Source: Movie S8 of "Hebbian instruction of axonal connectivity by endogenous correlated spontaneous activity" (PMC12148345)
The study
The authors image spontaneous retinal waves and single retinal ganglion cell (RGC) axons in the superior colliculus (SC) of awake, head-fixed mouse pups before eye opening, and ask how activity relates to the shape of axon arbors.

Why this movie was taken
It shows an FRMD7 mutant (FRMD7tm) pup at postnatal day 9, for comparison with a wild-type pup filmed the same way. In the retina, FRMD7 is expressed in starburst amacrine cells, which are responsible for the pattern of the waves. Wide-field single-photon imaging of GCaMP6s, a calcium sensor, in RGC axons in the SC, in the dark. Colour shows fractional fluorescence change (ΔF/F), from 0 (dark blue) to 2 (red). Single panel; rostral (R) is up, caudal (C) down. Orange dashed lines are drawn on the image; the caption does not explain them, but they probably outline the two sides of the SC. Recorded at 10 Hz, played at 20x; no clock or scale bar.

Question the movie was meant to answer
Where does spontaneous activity appear in the SC of this mutant, and how does it spread, in what directions and over what extent?

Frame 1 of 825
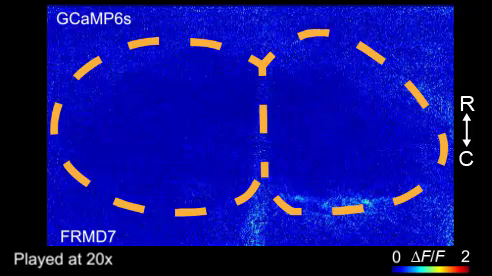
Each superior colliculus receives axons mainly from the opposite eye, arranged as a map of the retina: temporal retina projects rostrally, nasal retina caudally. Because GCaMP6s is in the retinal ganglion cell axons, its signal reports calcium entering these axons and their terminals when they fire, not the response of collicular neurons. Before the eyes open, the retina generates its own activity. In other work, starburst amacrine cells excite one another and neighbouring ganglion cells with acetylcholine, so a wave sweeping across the retina reappears as a wave across the collicular map. In mice around this age, inhibition from starburst cells helps bias wave direction. FRMD7 is needed in these cells for the asymmetric inhibition behind horizontal direction selectivity, so the mutant tests whether waves still arise and how their directions and extent change.

At this moment, both retinas are probably between waves, since the axons across nearly all of both colliculi sit near zero ΔF/F. The exception is a weak, patchy band along the caudal margin of one colliculus, which could be a few active nasal-retina axons or the remains of an earlier event. Dim baseline fluorescence or slight movement at the tissue edge could also produce it, as similar speckle lies outside the colliculus, so I would not yet call it a wave.

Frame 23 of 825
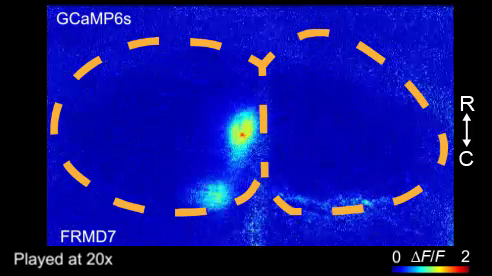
A retinal wave has now started in one eye: axons along the medial border of the opposite colliculus fire first, from mid-colliculus back toward its caudal end. Medial colliculus is known to receive ventral retina, so the wave probably began there. The calcium signal then fades caudally and strengthens rostrally, gathering into a compact patch that peaks near the top of the scale and edges slightly away from the midline. This is a short caudal-to-rostral shift, corresponding to nasal-to-temporal spread in the retina.

Axons at the caudal margin then light up as a second, weaker patch. Faint signal between the patches could mean one wavefront split, perhaps around recently active, refractory retina, but a separate initiation is also possible. Starburst cells lacking normal FRMD7 evidently still support waves.

The other colliculus stays silent, consistent with independent retinas. Its caudal band has barely changed, so it is probably edge noise rather than firing axons.

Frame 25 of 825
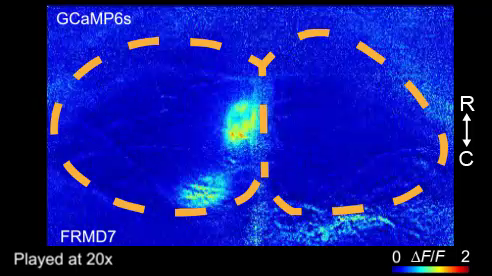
The retinal wave is still advancing, with its two active zones now heading different ways. Axons at the caudal margin fire more strongly, and their patch extends away from the midline, which means activity in nasal retina is spreading from ventral toward dorsal. The medial patch reaches a little farther rostrally but hardly moves sideways, so a rigid shift of the brain cannot explain both changes. The weak signal between them still does not settle whether one wavefront split or two sites started separately. Either way, recruitment remains local, and most of this colliculus is quiet.

The pup probably also moved. Fine streaks appear across both colliculi, including the silent one, and mottling brightens beyond the caudal border, as expected when vessels and tissue edges shift. The new stripes and hot spots inside the patches therefore need not mark separate groups of firing axons. The opposite colliculus shows no wave, which supports reading its caudal band as an edge effect.

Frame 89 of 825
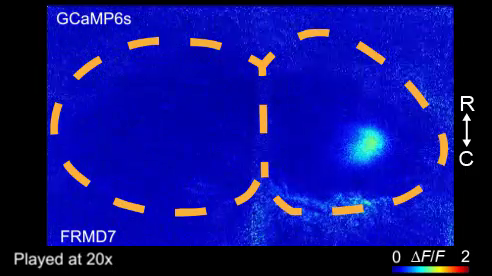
The first wave ended and the other retina produced its own. In the first colliculus, both active zones moved away from the midline as ventral-to-dorsal spread in the retina, then faded before reaching the lateral edge. This corrects my view that they were heading different ways: the medial zone was only later to move sideways. A weak, diffuse rise followed at that colliculus's rostrolateral margin. It began during a small movement but persisted on this side alone after the movement settled, so a few ganglion cells in dorsal temporal retina probably fired. A faint spot that lit briefly lateral to where the first wave died may be a small, failed event.

The second wave began in axons beside the midline at the rostral end of the opposite colliculus and moved laterally and caudally. Its front lengthened into a curved band, then lost its caudal limb, leaving the compact patch still active now. Axons behind it returned to baseline, so a narrow zone of firing travels across the map. Refractoriness in the starburst network probably keeps it from turning back and could shape its bends, though this signal cannot show that. Two waves are too few to attribute their medial-to-lateral course to the FRMD7 mutation.

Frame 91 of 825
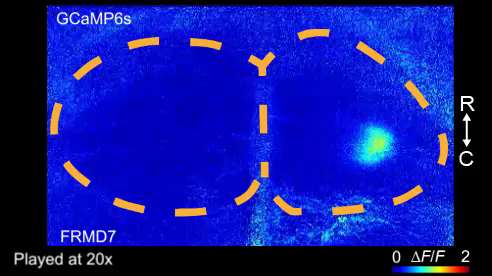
The retinal wave is still travelling in the same direction, with ganglion cells farther into dorsal retina joining as those behind fall quiet. In the colliculus, the active patch gains ground on its lateral side and dims on its medial side, keeping about the same size and peak. Its movement is now almost purely lateral, without the earlier caudal drift. Because GCaMP6s decays slowly, the dimming medial part probably reports axons that have already stopped firing, and the true firing zone is likely narrower and closer to the lateral edge.

A faint, grainy rise also appears along the outer margins of both colliculi, the midline and the tissue beyond. Two independent retinas would be unlikely to drive such a shared pattern, and it extends outside the map, so the pup probably moved. The patch's shift of position is small enough that movement may contribute, but it continues the course already under way. The opposite colliculus still shows no wave.

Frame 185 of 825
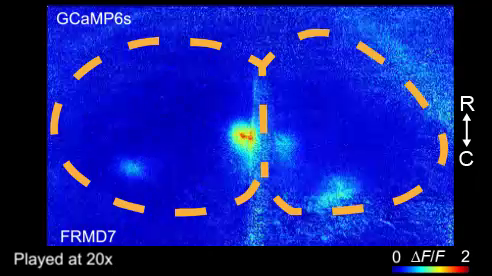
The mutant retinas keep producing compact waves, now along the other axis of the map too. The second wave split near its lateral border; the caudal limb died first, and the other reached the border, drifted rostrally and faded. The other retina then began a third wave. Axons at the rostral margin of its colliculus fired strongly and the active zone moved caudally, meaning temporal-to-nasal spread in the retina. Partway along, a medial limb parted, ran to the midline and died. The main limb went on caudally, then divided again into a weak spot creeping laterally and a strong patch that swept to the medial border, stretched along it and turned back rostrally. That patch is the intense activity now beside the midline, so a single branching wave has crossed much of the map. Wild-type waves at this age favour temporal-to-nasal spread [PMC8805704]; this mutant can still produce that course, but the mixed directions so far cannot establish whether the bias is lost.

As that patch neared the midline, axons at the mirror position of the opposite colliculus also fired. They stretched along their own medial border at nearly the same strength, then divided into the weaker medial and caudal patches seen now. An equally strong medial event in the first wave had no such partner, which argues against scattered light. The two retinas may have fired together by chance or through some coupling; in other work their activity is weakly correlated [PMC4960261]. Streaking along the midline suggests movement, making the exact borders and peak uncertain.

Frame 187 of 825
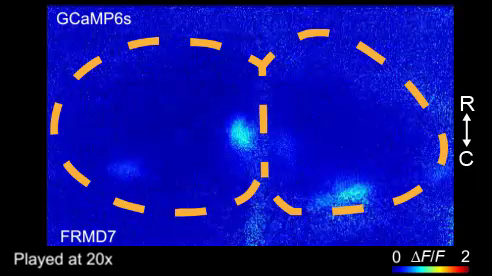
The retina driving the strong midline patch is falling quiet, while nasal retina of the other eye sustains a moving wave. The axons beside the midline drop from near the top of the scale to roughly a third of it, keeping signal mainly on their lateral side. This could be a slight ventral-to-dorsal advance in the retina, or medial axons going quiet first. The weaker medial patch across the midline fades at the same time, and by a somewhat larger fraction. It had been nearly as strong as its partner shortly before and has weakened faster, which scattered light from that partner would not do. Two retinas firing together for a short while fits better, though ipsilateral axons cannot be ruled out.

The caudal patch, the other limb of that eye's wave, nearly holds its strength and shifts laterally along the margin, leaving a faint medial tail. It persists as the midline streak disappears, which supports a genuine wave rather than movement. In the first colliculus, the faint caudolateral spot also creeps laterally as it dims, probably the last of that limb of the third wave.

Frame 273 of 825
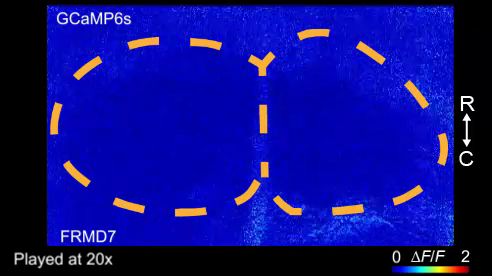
Both retinas are between waves now, after another round of local events. The caudal wave followed the colliculus margin to its lateral border, where a separate patch had already lit, then bent rostrally along that border and died out. This confirms it as a genuine, mainly ventral-to-dorsal wave along nasal retina. The same retina then launched another: axons at the rostral margin fired weakly and a strong oblique band formed just caudal to them. The band parted into two limbs. The lateral limb advanced caudolaterally and faded, while the medial limb slid caudally beside the midline and died later. The net course was temporal-to-nasal, with little net dorsal or ventral drift, so the medial-to-lateral course of the early waves is not a rule in this mutant.

In the middle of the opposite colliculus, a patch grew from a spot, hollowed into a hook and shrank to a remnant that drifted caudolaterally. Its position did not match the other wave, so it was probably that retina's own short wave.

The late medial limb, although close to the border, cast no counterpart across it. The remaining caudal mottling extends outside the map and is probably movement.

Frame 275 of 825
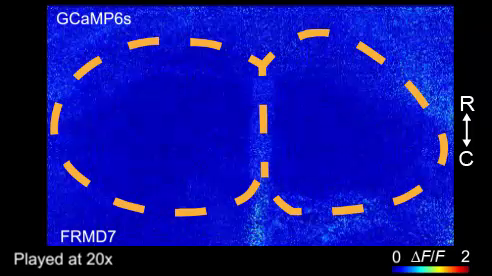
Both retinas remain between waves: ganglion cell axons across the interior of each colliculus stay near zero ΔF/F, with no new patch and no moving front. Starburst cells have a long afterhyperpolarization in other work, which helps space waves apart. It probably contributes to this pause, although local refractoriness alone would not explain why both whole maps are quiet together.

What does rise is a faint, grainy signal along the midline, the rostrolateral margins of both colliculi and the tissue beyond them. It appears on both sides at once, does not travel and extends outside the retinal map, so it probably reflects the pup moving again, or blood-volume changes, rather than axons firing. Such shifts produce large fractional changes where baseline fluorescence is low, which would explain why the well-labelled interior barely changes. I would not count this as a wave when judging the mutant's wave extent or direction.

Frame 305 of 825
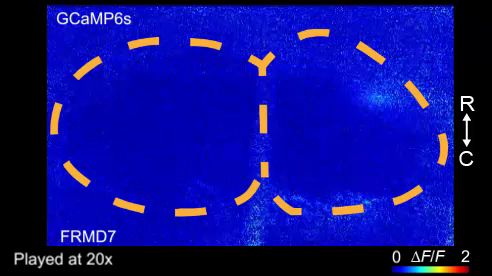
The pause ended in only one retina, with two small events at separate places. Soon after the last note, axons in the caudolateral part of one colliculus, which represents dorsal nasal retina, lit as a compact patch at about a third of the scale. The patch dimmed almost in place and vanished, so this was probably an initiation that recruited too few starburst neighbours to spread. Refractory tissue around it could have confined it, but this signal cannot show that.

After a quiet gap, axons in the rostrolateral part of the same map, dorsal temporal retina, began to brighten. Nothing bridged the two sites, so a second initiation is more likely than one travelling wave. The rise was first diffuse and grainy, as movement could produce, but it has now gathered into a patch inside the map, favouring firing axons. It is too early to assign a direction. The opposite colliculus stays silent, and the caudal mottling only flickers.

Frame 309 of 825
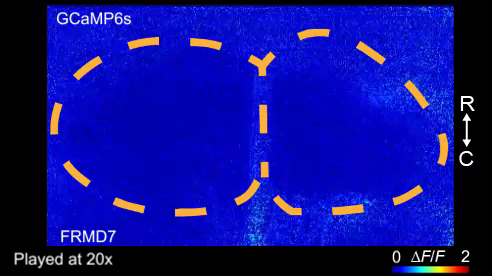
The small event in dorsal temporal retina is dying out without becoming a wave that crosses the map. The rostrolateral axons have lost their compact patch, leaving a faint, grainy signal slightly closer to the lateral margin. This could be a brief spread toward more dorsal retina before the starburst network failed to recruit more neighbours. But the remnant is too weak and diffuse for me to assign a direction, and the signal along that margin also rises when the pup moves.

The pup probably did move partway through: the midline, the tissue beyond the caudal border and the rostrolateral surroundings brightened together with fine streaks, then fell back almost at once. Such a brief change on both sides and outside the map is unlikely to be axonal calcium. The earlier patch stood out before this disturbance, so I still favour a real but weak event. The opposite colliculus remains silent.

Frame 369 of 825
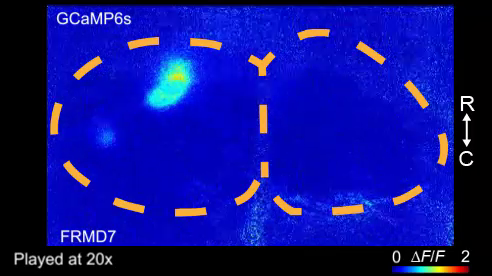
Both retinas became active again, with overlapping waves that took different courses across their maps. In the colliculus that had been silent, axons at the lateral margin fired weakly, then a stronger rostrolateral patch formed, showing that activity began in dorsal retina. It lengthened into an oblique band, brightest at its two ends. The medial end kept advancing toward the midline and is now the main patch, just over half scale, while the lateral end drifted slightly caudally and dimmed to a spot. Activity therefore spread mainly from dorsal to ventral through temporal retina. The axons between the two ends have returned toward baseline, probably because the front split as part of the network failed to recruit neighbours.

Meanwhile, caudomedial axons in the opposite colliculus fired as a patch that grew toward the medial border and the caudal margin, then broke into two limbs. A weak strip ran rostrally along the midline, spreading nasal-to-temporal along ventral retina, and faded. The stronger caudal limb turned laterally and vanished before reaching the border, a ventral-to-dorsal course in nasal retina. The non-matching positions and directions favour independent waves over scattered light or movement. All these courses occur in this mutant, with extents that are still local.

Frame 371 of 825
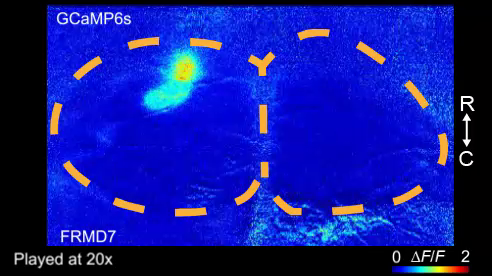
The wave in temporal retina is still advancing, and its leading part now turns toward more temporal as well as ventral retina. In the active colliculus, the strongest axonal calcium signal shifts rostrally and slightly medially and rises to about two thirds of the scale. The caudolateral lobe of the patch stays at about a third, with its outer edge creeping slightly caudolaterally. Slow GCaMP6s decay could sustain this lobe, but not extend its edge, so a few neighbouring axons may still be joining there. The separate lateral spot has nearly faded, so that branch of the wave is probably failing.

The pup probably moved again: fine streaks cross both colliculi and the midline, and the tissue beyond the caudal border brightens sharply. The patch's two ends shift in different directions, so a rigid displacement alone cannot explain its change, though small edge shifts are uncertain. The opposite colliculus shows no wave.

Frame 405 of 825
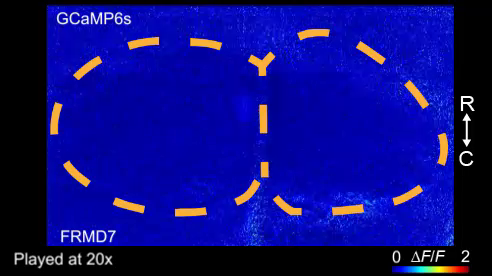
The wave in temporal retina crossed to ventral retina, turned toward nasal retina and died, leaving both retinas between waves. In the colliculus, the rostral patch first moved medially and rose close to the top of the scale. It then weakened and stretched obliquely; the limb nearest the midline survived as a compact patch that slid caudally along the medial border, now only a faint trace. The sharp turn probably reflects the front running out of ventral retina and recruiting the starburst neighbours still available.

The caudolateral lobe separated and moved caudomedially as a second limb before fading. I was too cautious about it: slow sensor decay cannot explain that course.

A small patch also lit briefly beside the midline, ahead of both limbs, probably a separate failed initiation. The main wave ended just rostral to it, so recent activity there may have helped stop it, though reaching the border could suffice.

In the opposite colliculus, a discrete patch lit just inside the caudolateral margin, grew to nearly a third of the scale, slid a short way caudally along the margin and faded. The midline and the tissue outside the map stayed steady meanwhile, so this was probably a short wave in dorsal nasal retina, heading nasally.

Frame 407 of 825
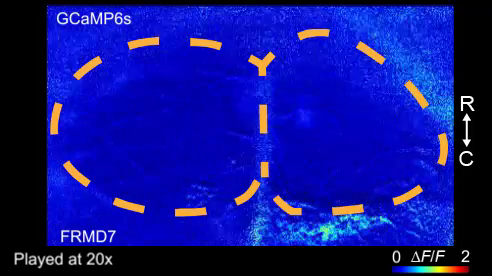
Both retinas are still between waves, and the pup has probably moved again. The last trace of the temporal-retina wave beside the midline has sunk into the background, so that wave is over, and axons across most of both maps stay near zero ΔF/F.

The strongest rise, to about half the scale, lies in tissue just beyond the caudal border of the opposite colliculus, while the mottling just inside that border thins. Fine streaks, the midline and the rostrolateral surroundings brighten at the same time. A shifting tissue edge explains this better than firing axons. It differs from the earlier caudolateral patch there, which lay inside the map and came without streaks or a rise elsewhere, so I still read that one as a retinal event.

One faint spot is different: it lies inside the same map, a short way lateral to the midline at mid rostrocaudal level, and is round rather than streaked. It could be a few ganglion cells in ventral to central retina starting to fire, but it is too weak, and coincides too closely with the movement, to call an initiation.

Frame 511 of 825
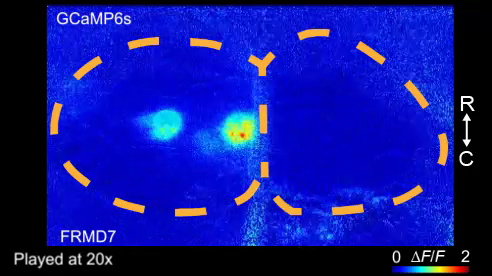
After a long pause in both eyes, one retina has produced a large, multi-part event that spreads mainly from dorsal to ventral. It began at two separate sites in its colliculus: axons at the rostral margin, temporal retina, fired first, and soon afterwards a stronger patch lit at the lateral margin, dorsal retina. Nothing bridged them, so two near-simultaneous initiations are more likely than one wave that broke up. The rostral activity parted, and its lateral piece drifted to the lateral margin and died. The lateral patch spread as a band around the caudolateral margin into a strong caudal patch, which swept medially and turned rostrally to form the patch now beside the midline, its faint tail marking the path. A small piece left behind laterally became the central patch, also moving medially.

The other colliculus shows no counterpart, although this medial patch is as strong as, and almost in the same place as, the earlier one that had a partner. That argues firmly against scattered light as the explanation for the earlier pair. During the pause, the faint medial spot there vanished, then a clearer one, about a quarter of the scale, appeared slightly caudally without movement streaks and faded almost in place, favouring local retinal firing.

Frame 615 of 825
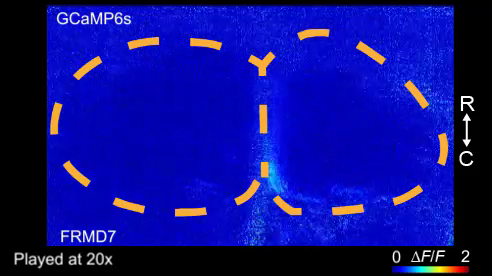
The two retinas took turns. The dorsal-to-ventral event ended as its axons beside the midline narrowed to a fading strip that slid caudally, so that wave ran out at the ventral retinal edge.

The other retina then launched a far-reaching wave. Axons in the rostral part of its colliculus, temporal retina, fired weakly, then formed a stronger, curved band that parted into two limbs. One moved to the medial border and slid caudally along it, shedding a piece at its caudal end; the other moved caudolaterally, then turned back toward the midline. The piece and the lateral limb met again in caudal colliculus, and a further patch lit at the caudomedial corner before the whole map fell quiet. The net course was temporal-to-nasal, so this mutant can carry activity across most of that axis, though in fragments. Refractory or weakly excitable retina may have kept the limbs apart until they rejoined. During this wave, a weak patch at the rostral margin of the first colliculus drifted caudally and faded, a small temporal-to-nasal event of its own.

Now axons at the caudomedial corner rise to about a third of the scale, with a faint extension along the medial border. The absence of streaks or a matching rise across the midline favours a new initiation in ventral nasal retina, with no direction yet.

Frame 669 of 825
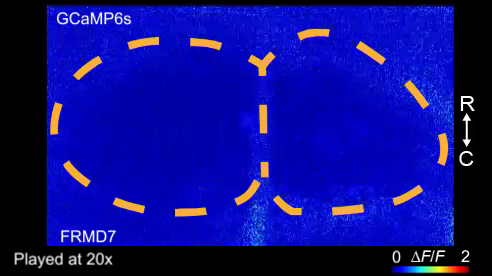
The initiation at the caudomedial corner did become a short wave before both retinas went mostly quiet. Its axons rose to just under half the scale and lengthened rostrally into a strip covering the caudal half of the medial border. The strip then shifted slightly away from the midline and faded. Activity therefore spread nasal-to-temporal along ventral retina, with a small dorsal step, and stopped well short of temporal retina. The pup moved only as the strip was already dimming, with streaks across both colliculi and strong mottling beyond the caudal border, so movement cannot account for the rise.

After a pause, two events failed to spread. A faint spot lit beside the midline near the rostral end of the same colliculus and vanished. Then axons near its centre, representing central retina, lit briefly as a compact, round patch at about a quarter of the scale or less. Its surroundings stayed flat and streak-free, so this was probably a small cluster of ganglion cells firing together. It vanished almost in place, so starburst recruitment probably failed at once. Since adjacent retina had been quiet, weak excitation may explain this better than refractoriness.

A very faint spot beside the midline of the opposite colliculus is too weak to call an initiation.

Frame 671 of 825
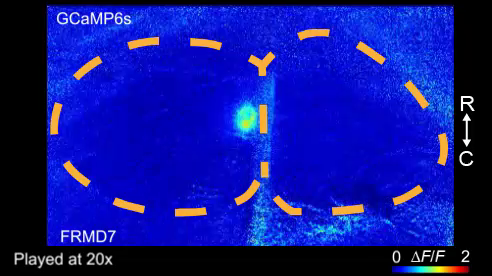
One retina has just started a strong local event: the ganglion cell axons beside the midline, at mid rostrocaudal level, jump from barely above baseline to mostly a third to a half of the scale, with a hotter core. This corrects my last note, because the faint spot there was probably the first sign of this initiation. The medial position points to ventral retina, where starburst cells have probably recruited a small group of neighbouring ganglion cells to fire together. The axons brightened almost in place as a compact, rounded patch, so there is no direction yet; the core sits toward the patch's caudal side, too slight an offset to call spread.

The pup moved as well, since the midline, outer margins and tissue beyond the caudal border brighten with streaks. That could distort the core and edges, but not easily create a discrete, strong patch inside the map. The other colliculus has lost its central event and shows no matching patch.

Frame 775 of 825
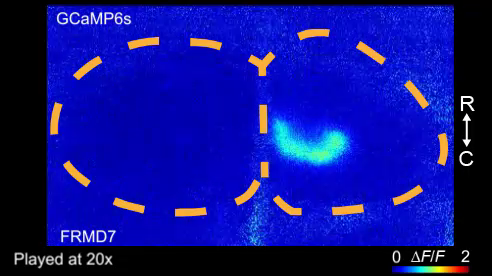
The two retinas took turns again, and the one now active is sending a broadening wave from temporal toward nasal retina. The local event beside the midline did become a wave. Its axons lit an elongated band that moved laterally and rostrally, then parted into two limbs. The rostral limb peaked near three quarters of the scale at the rostral margin, curved laterally and then caudally, and ended near the lateral border. The caudal limb moved caudolaterally, stretched obliquely and nearly faded. A patch then rose at the caudal margin close to the medial end of that fading limb, grew to half the scale, and swept back to the medial border, where it died. It was probably a rekindled continuation, though a new initiation is possible. One branch therefore ran ventral-to-dorsal through temporal retina, while activity in nasal retina turned back toward ventral.

Meanwhile, a weak patch in the other colliculus drifted caudally along the lateral margin and vanished. Its axons later fired weakly at the rostral margin, then as a compact central patch, and now as an arc bowed caudally that almost reaches the midline. That shape suits a front spreading sideways as it advances, with its middle leading. The first colliculus is silent, so the retinas probably act independently. The mutant still produces the temporal-to-nasal course, alongside other directions.

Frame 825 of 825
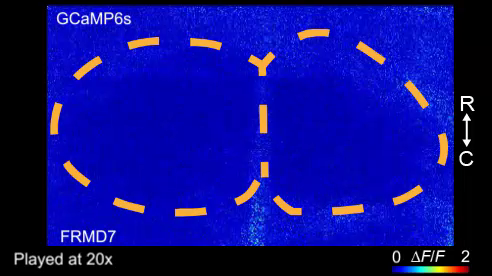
The temporal-to-nasal wave turned toward dorsal retina and died, leaving both retinas between waves as the recording ends. Axons beside the midline went quiet, leaving a faint caudomedial trace, while the lateral part of the arc advanced and became a crescent bowed laterally. It then shrank to a caudolateral patch with a faint rostral tail and vanished inside the border. My last note, with the middle of the front leading caudally, therefore described only a phase: the lateral limb carried the wave on. Local refractoriness or weak starburst recruitment may have bent the front, but axonal calcium cannot separate them.

Meanwhile, a compact patch lit near the centre of the other colliculus and faded almost in place, probably that retina's own failed initiation.

Across this recording, the mutant sustains discrete, often fragmented waves in varied directions, many covering only part of the map. Whether the normal bias is lost requires counting waves against wild type.

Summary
Before eye opening, starburst amacrine cells excite one another and neighbouring ganglion cells (known from other work), so retinal waves reappear in ganglion cell axons across the opposite colliculus. GCaMP6s reports calcium in those axons, not collicular firing. I give frame numbers because frame spacing in real time is not stated.

Both retinas start nearly quiet (frame 1). One sends a medial-to-lateral wave (13-47), then the other does (47-113). A third starts rostrally, runs caudally, branches twice, and ends beside the midline just as the other colliculus lights at the mirror position (113-203). A further wave runs caudally in two limbs (217-257). Overlapping waves then cross the two maps in different directions (335-405). An event begun at two sites spreads mainly laterally to medially (479-531), and a fragmented wave crosses most of the map rostrally to caudally (527-587). A short wave climbs rostrally along the medial border (613-625), a midline event becomes a branching wave (671-755), and a final caudally directed wave turns laterally (739-797). Weak local events fade almost in place (279-287, 459-467, 659-667). Both maps end quiet (825). The two retinas mostly act independently. Rises shared with surrounding tissue probably reflect movement.

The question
The movie answers this partly. Activity appears in both colliculi, in rostral, caudal, medial, lateral and central parts of the map. Waves travel medial to lateral (13-113, 671-755), rostral to caudal (113-177, 217-257, 527-587, 739-779), lateral to medial (335-405, 479-531), along the caudal margin (183-203) and, briefly, caudal to rostral along the medial border (351-363, 613-625), often turning or splitting. Many cover only part of the map; others reach much farther (113-193, 479-531, 527-587, 671-755). Direction is mixed but not uniform: caudal spread is still common, at about a third of local movement. In the wild-type pup filmed the same way it is over half, with broader bands sweeping caudally. That difference is in the direction of a weakened bias, but one pup of each genotype cannot establish it, or any change in extent; that needs counts across animals.

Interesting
1. Fronts often split into limbs with different fates, and some rejoin (149-177, 229-257, 359-405, 541-579, 697-743). Local refractoriness or patchy starburst recruitment could cause this. I am sure of the splitting, not of its cause. Fronts also split in the wild-type pup, so splitting itself does not need loss of FRMD7. Imaging starburst calcium in isolated mutant and wild-type retinas would test whether it is more frequent.

2. Some compact events fade almost in place (279-287, 459-467, 659-667), suggesting initiation and propagation have separate thresholds. I am moderately sure these are retinal events. Counting them against preceding local quiet time, and blocking or enhancing cholinergic transmission, could separate weak excitation from refractoriness.

3. Caudomedial axons on both sides of the midline fired together, stretched along their borders as mirror images, and faded together (177-189). Equally strong medial patches at other times had no partner (23, 511, 671-679), so scattered light is unlikely. Chance, ipsilateral axons or occasional synchrony between the eyes remain; weak correlation between eyes is known from other work [PMC4960261]. My confidence in the cause is low, since this was seen once. Silencing one eye while imaging both colliculi would distinguish these.

